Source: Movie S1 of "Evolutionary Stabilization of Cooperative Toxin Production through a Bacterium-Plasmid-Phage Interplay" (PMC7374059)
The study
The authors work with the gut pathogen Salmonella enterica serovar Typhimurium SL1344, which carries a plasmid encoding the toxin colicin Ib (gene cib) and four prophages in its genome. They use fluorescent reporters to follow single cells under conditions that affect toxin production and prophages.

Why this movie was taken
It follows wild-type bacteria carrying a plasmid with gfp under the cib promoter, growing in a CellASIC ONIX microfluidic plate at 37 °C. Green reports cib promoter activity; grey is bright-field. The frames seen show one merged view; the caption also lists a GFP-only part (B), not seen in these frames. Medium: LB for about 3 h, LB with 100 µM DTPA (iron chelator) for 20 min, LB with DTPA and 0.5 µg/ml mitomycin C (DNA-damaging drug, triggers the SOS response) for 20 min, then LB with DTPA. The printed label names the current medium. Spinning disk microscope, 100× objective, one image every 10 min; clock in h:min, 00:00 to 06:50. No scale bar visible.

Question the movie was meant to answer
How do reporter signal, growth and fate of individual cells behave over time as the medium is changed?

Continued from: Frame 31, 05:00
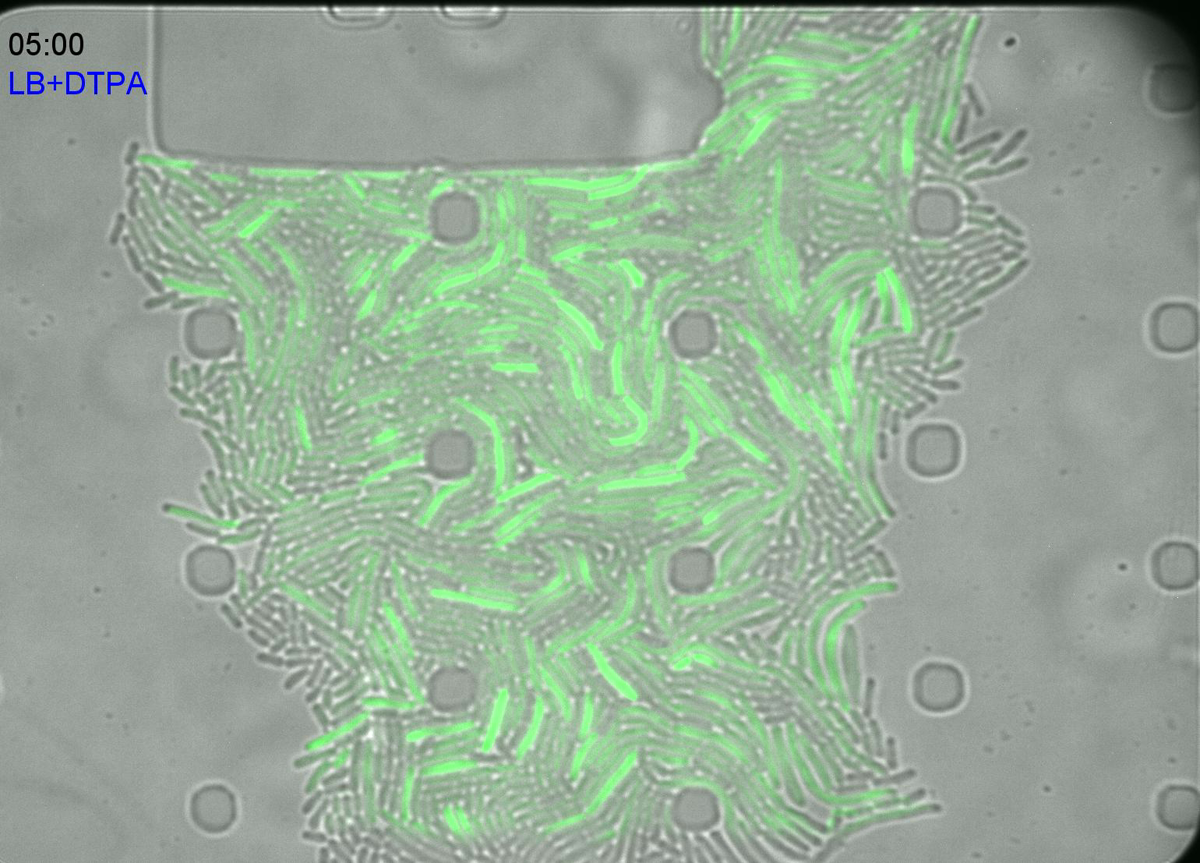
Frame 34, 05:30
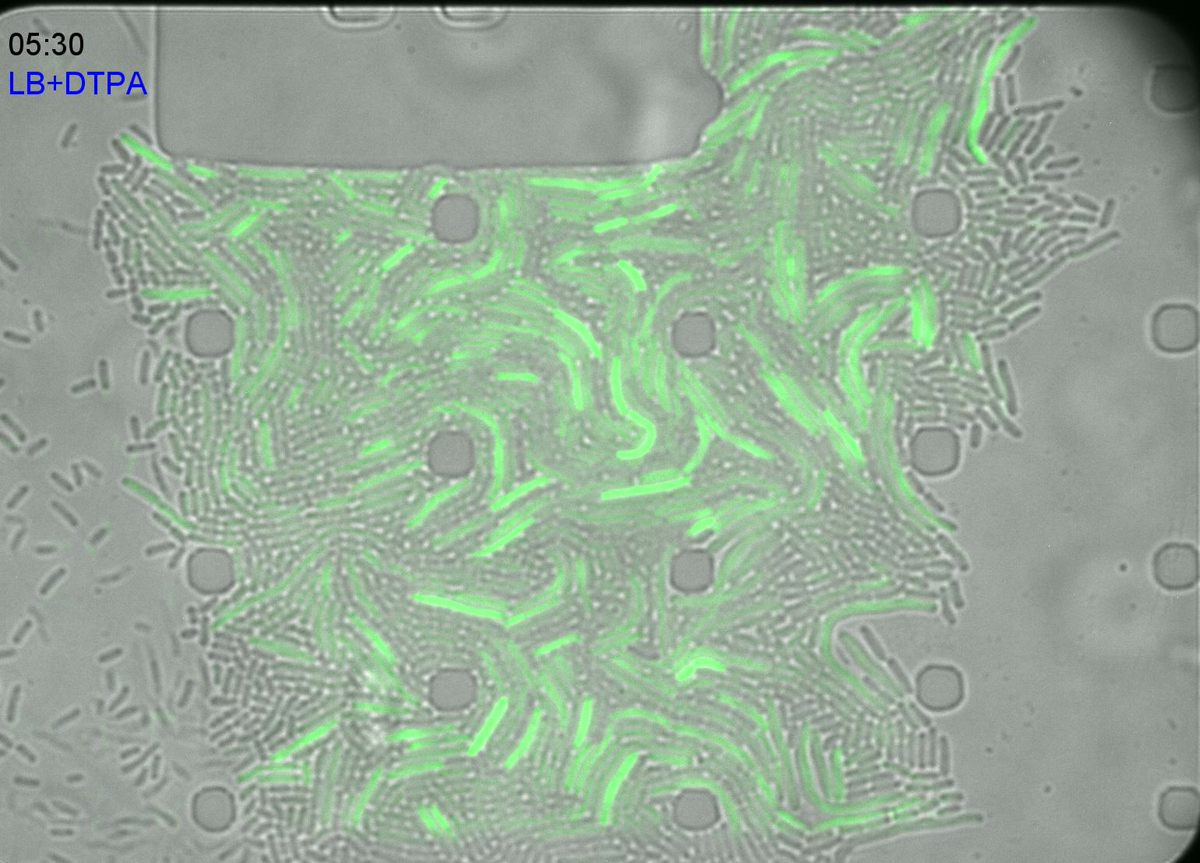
Salmonella's fates are diverging further, and strong cib expressers continue to disappear. Dim, short rods keep dividing: both margins push outward past the posts and compact mosaics of short cells spread in the interior, fitting SOS shutdown and dilution of GFP. Some strong expressers, such as the long straight central rod, barely lengthen, suggesting growth is stalling, while the filament at the upper right margin grows and brightens, so SOS probably persists there.

A very bright rod near the lower centre vanishes between 05:00 and 05:10, leaving only a small dark remnant, and the curved filament at the lower right margin is lost between 05:20 and 05:30 while the dimmer filament lying along its outer curve stays. Dilution is too slow for this, so envelope rupture, probably prophage-driven, is likely; tilting out of focus is possible. A small, bright, bent patch near the lower centre keeps its GFP from 05:00, so it is probably a buckled cell, not a lysing one.

Mostly dim loose rods appear beyond the left margin from 05:10, too suddenly for local growth; they probably drifted in from elsewhere.

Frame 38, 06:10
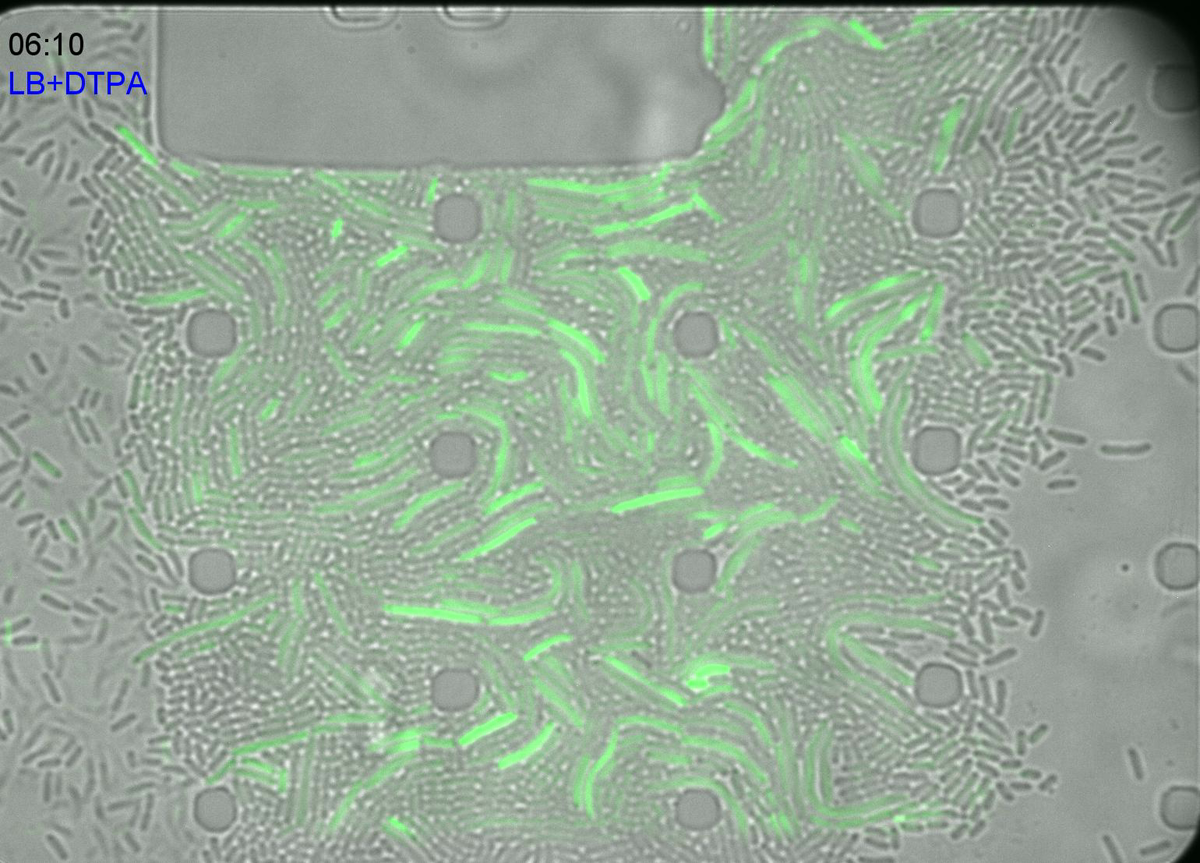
Salmonella's strongest cib expressers are disappearing one by one while their dim neighbours multiply, which strengthens the case for lysis. The bright filament at the upper right margin, still intact at 05:40, loses its GFP by 05:50. The hooked structure beside the central post is two bright cells lying end to end, with a visible junction since about 05:00; the upper one is lost by 05:50 and the lower by 06:00, so each compartment fails on its own. Two more go between 06:00 and 06:10: a bright rod near the lower right and one of a side-by-side pair near the right-hand posts, whose partner stays bright. Dilution cannot act within 10 min, and neighbours close over the sites. Prophage lysis proteins probably rupture these SOS-induced cells, releasing phage and any accumulated colicin, though neither is visible here.

High GFP does not set the time of death: the straight central rod stays bright and nearly unchanged in length, so it may be arrested without having triggered lysis. Short, dim cells spread past the right-hand posts, and GFP thins across the sheet, fitting recovery and dilution. Nearby cells keep growing beside lost ones, as expected if plasmid-encoded immunity protein protects kin from colicin.

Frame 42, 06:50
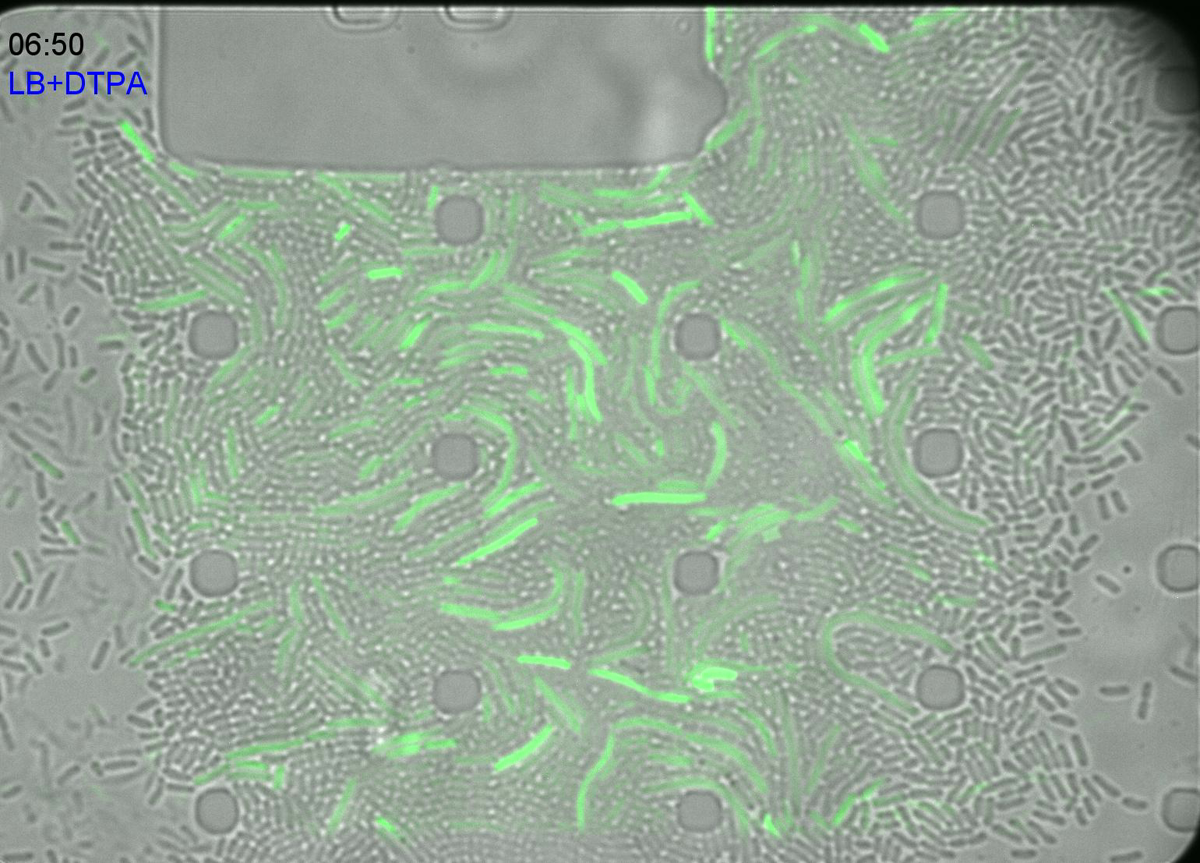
Salmonella's elongated cib expressers continue to be lost while recovered cells repopulate the chamber. Losses peak between 06:10 and 06:20, when a bright long cell left of centre, a bright rod below a lower post, a filament just below the chamber wall and the broad filament right of the central posts all lose their GFP. A diagonal filament nearby and a cell at the corner of the chamber wall follow by 06:30, and one near the upper right margin by 06:40. Each disappears within one interval while neighbours keep their signal, so local envelope rupture, probably by prophage lysis proteins, fits better than dilution or bleaching. No bright cell is clearly lost after 06:40, perhaps because the most readily induced cells have gone.

Death remains incomplete: the straight central rod stays bright and nearly unchanged in length to the end, and several long bright cells meeting in an arch near the right-hand posts survive. They may be growth-arrested, or prophage lysis may have failed or been delayed. Meanwhile short, dim rods crowd the right-hand side, consistent with restored division after SOS shutdown. Transient DNA damage has thus left a mixed population: dividing survivors, intact expressers and probable lysed cells that could release colicin, though release is not visible here.

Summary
Salmonella regulates the colicin promoter through two repressors, LexA and Fur, so DNA damage and iron shortage should both raise the cib reporter. Founders divided about every 30 min in LB, with low, uneven GFP. One cell filamented from about 01:20 and another brightened and filamented from about 02:40, before chelation could explain it; neither was seen to divide again. After DTPA (03:00) two cells brightened by 03:10 and a weak wider rise began at 03:20. The strong general rise came between 03:40 and 04:20, after mitomycin C (from 03:20) was removed, while cells elongated. This fits persistent DNA damage: RecA inactivates LexA, and SulA probably blocks division. From about 04:40 the population split. Many cells became short, dim and dividing, consistent with repair and SOS shutdown, while others stayed long and bright. From 04:50-05:00 individual long cells, mostly bright ones, vanished within single 10 min intervals, probably by prophage-driven lysis, with most losses between 05:40 and 06:30. At 06:50 dim dividing cells dominated the margins, while intact bright cells remained in the interior.

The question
The movie answers most of this. Reporter signal and growth are clear: GFP is weak and rare in LB (00:00-03:00), widespread by 04:20, highest overall at about 05:10, and strongly heterogeneous after that, while total biomass keeps expanding to 06:50. Fate is less certain. About fifteen abrupt losses between 04:50 and 06:40 suggest lysis of some expressers, but others survive to the end, and no burst is caught at 10 min sampling. In the companion movie of prophage-free bacteria under the same treatment, long bright filaments persist and keep lengthening to 06:50 with hardly any abrupt loss, which supports prophages as the cause, though this is one movie per strain. Short, dim dividing cells appear there too, so recovery does not depend on prophages. The movie separates iron chelation from DNA damage poorly, because DTPA acted alone for only 20 min, and it does not show that colicin is released; that needs a direct release assay.

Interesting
Strong expression and death are uncoupled. The straight, bright central rod barely changes length from 05:30 to 06:50 without losing GFP, while other bright cells vanish, and one very long filament with little GFP vanished by 05:00. The rod may be arrested or have failed lytic induction. Its persistence is clear; the cause is a guess. A prophage lysis-gene reporter plus a membrane-integrity dye would test it.

Spontaneous filaments lost their GFP without recovering division. The lower one stopped lengthening at about 02:30 and faded; the one bright at 03:00 apparently kept elongating round a central post, dimmed, stayed dim after the drug while neighbours brightened, and disappeared by 05:00. They may be cells in which prophage development or irreparable damage had already shut down expression. Confidence is moderate, because crowding obscures the second filament's identity. A sulA reporter with a prophage reporter, in LB alone, would test it.

Recovery is conspicuous at the colony edge, where short, dim cells predominate at 06:50, although some rods also drifted in from outside. Edge cells may have better nutrient access, or dividing cells may simply push outward. The pattern is clear, but crowded interior cells gain stray light. Lineage tracking and growing cells in single-file channels would separate these explanations.

